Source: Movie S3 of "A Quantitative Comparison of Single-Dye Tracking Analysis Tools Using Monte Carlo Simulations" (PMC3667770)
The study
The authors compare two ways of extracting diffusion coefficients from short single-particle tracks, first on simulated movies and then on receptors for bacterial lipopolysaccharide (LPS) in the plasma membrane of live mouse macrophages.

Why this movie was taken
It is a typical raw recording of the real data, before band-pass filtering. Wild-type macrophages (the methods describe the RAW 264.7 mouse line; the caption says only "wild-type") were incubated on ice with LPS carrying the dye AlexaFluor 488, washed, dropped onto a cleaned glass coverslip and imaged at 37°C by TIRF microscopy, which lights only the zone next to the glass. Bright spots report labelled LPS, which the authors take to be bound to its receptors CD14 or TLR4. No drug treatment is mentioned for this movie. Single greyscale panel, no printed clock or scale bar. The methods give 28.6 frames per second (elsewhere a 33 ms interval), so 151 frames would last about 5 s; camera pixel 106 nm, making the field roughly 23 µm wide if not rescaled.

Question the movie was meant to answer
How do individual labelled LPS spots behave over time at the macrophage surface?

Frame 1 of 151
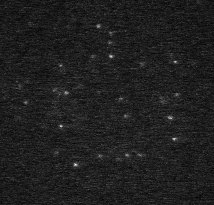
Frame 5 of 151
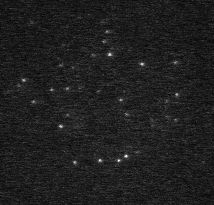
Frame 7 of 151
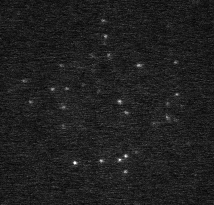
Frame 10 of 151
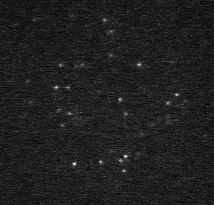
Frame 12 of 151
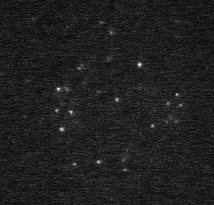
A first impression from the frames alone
LPS appearances seem to reuse a limited set of places over seconds. Seen: apart from spots followed continuously, several places host LPS again after long absences. The lower-left position is occupied in frames 1-19 and again at 91-116. The point below the central spot is occupied around 69-72 and 108-116. The upper-centre position is occupied around 65-73 and 124-138. The far lower-left is occupied at 105 and 142-151. Stage drift cannot produce this, because immobile spots hold their position for about 3 s. The notes treat most returns as individual short blinks. Inference: the basal membrane may contain discrete hotspots (adhesion-close patches, capture sites or corrals) where LPS becomes visible, so visibility and restraint would share a spatial map. Blinking of a fixed set of held molecules is the simpler alternative.

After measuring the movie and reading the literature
LPS spots reuse thin lines at cell edge
In one macrophage, labelled LPS reappears at a few of the same places seconds later, mostly near the cell edge, where tracks run along thin outward-pointing lines; this suggests that membrane shape near the glass, rather than special capture sites, sets much of the pattern, but the shape itself was not imaged.

What could not be tested comes first: there is no second cell, no membrane or contact image, no cell-free dye movie, and no way to tell a returning molecule from a new one. All that follows is one macrophage.

The first reader saw labelled LPS coming back to the same places over the whole lower membrane. Reuse is real, but narrower than that. Sixteen of 53 tracks beginning in the last 2 s lie within 0.21 µm of a place used by frame 60, against 2.35 when one map is shifted over the other and never more than 8. After removing a hazy background spot and merging repeats, it is 8 of 43 sites against 1.77. Sparse settings weaken the test, to p 0.14 at worst.

Of the six named sites, two are clear reuse: lower-left and upper-centre, where later occupants walk in. The left end and the right-hand pair were simply occupied for a long time. The other two are weak.

The excess is strongest at the edge, 13 pairs against 1.4, and not significant in the interior, 3 against 1.0. The 13 pairs are only 8 places, one supplying five pairs, and 5 of the 8 were verified empty for a second.

At the edge, 39 elongated tracks point 24 degrees from radial against 42 when shuffled; inside there is no alignment. Visits to one place share an axis in 8 of 10 places within about 20 degrees; the lower-left reuse does not. Simulated spots show no radial bias. Narrow protrusions or folds near the glass would make LPS visible and guide it along a line. That is an inference about cause, about 60% likely.

Several results go against it. Only three of the five vacated edge places are clearly lines. One, at (124,170), looks like a spot going dark and returning. Both clear named reuses lie inside the outer zone. Sliding positions along the radial direction predicts only 4.1 of the 13 edge pairs, so preferred spots or same-molecule returns must add something. Still blinkers are a minority, about 11% of reuse tracks, but a mobile molecule blinking in its own strip remains possible.

The source paper pools all steps and maps no sites; Figures 1 and 5 show none, and Figs S3-S5 could not be opened. Revisited membrane domains (PMC7060040) and nearly one-dimensional motion on protrusions (PMC2518865) are known. What is new is only this instance for LPS on one macrophage.

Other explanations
1. Blinking or return of the same molecule: about 20% as main cause. For: many later visits start in place (median about 2 px from their mean) and many earlier visits end in place; (124,170) returns 0.1 px away. The pair ratio within 2 px falls from 11.0 to 4.5 between gaps of 5-15 and 80-110 frames, then is 9.4 on 5 pairs: not decisive, and a decline would favour blinking. Against immobile blinkers: only about 11% of reuse tracks spread <60 nm (median 173 nm); at lower-left and upper-centre occupants visibly walk in or out. A mobile molecule going dark inside its own strip is not excluded.
2. Capture sites or corrals: about 15%. For: spots at the left end, right pair, (9,82), (33,46) and (175,61) explore less than Brownian motion predicts, P 0.000-0.014, 5 of 26 mobile long tracks; excess along lines beyond radial sliding; two patches entered by successive walkers. Against: inner excess not significant; most long tracks look Brownian.
3. Footprint density alone: rejected by jitter and rigid-shift nulls.
4. Fixed background spot: true at (134,126); removed, result survives.
5. Track fragmentation: contributes; 3 of 8 outer places fail the vacancy check. Not enough for the five that pass.
6. Horizontal camera smear: rejected by the axis-shuffle null and by vertical or diagonal lines.

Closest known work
Nearest: PMC7060040 (opened by passages): KRasG12D in U2OS cells; pair correlation of trajectory-averaged positions shows different molecules, or one returning, visiting the same nanodomains for minutes. Same: reuse test and idea. Differs: protein, cell, tens of thousands of tracks, domains rather than edge lines.
PMC2518865 (opened by passages): virus particles on HeLa filopodia or retraction fibres, random motion restrained by protrusion width to almost one dimension. Same: the proposed geometry. Differs: cargo, cell, protrusions actually imaged.
PMC11217499 (opened by passages): topography makes membrane proteins, including GPI-anchored CD59, look clustered. Same: the artefact class. Differs: no edge lines, no LPS.
PMC7652837 (opened by passages): CD14 and TLR2 tracking in RAW 264.7 by TIRF; passages seen report no revisits or protrusions.
PMC2952625 (opened by passages): TRPM8 confined in corrals 0.4-0.8 µm in radius.
LEFT AS NEW: only the instance, LPS spots on one macrophage reusing radial edge lines over 4-5 s.

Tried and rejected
Local background in spot-free frames as contact proxy: 1.14 at reused against 0.42 at single-use tracks, but contaminated by the hazy spot and sub-threshold spots, not used. Excess against gap as a blink test: not decisive. Start-position clustering in long tracks: not significant below 4 px. Confinement simulation: most long tracks Brownian-like. S1 as lag control: too short. Searches for LPS, CD14 or single receptors on filopodia: no direct match. Not run: null restricted to vacated places; axis agreement against a radially aligned null.

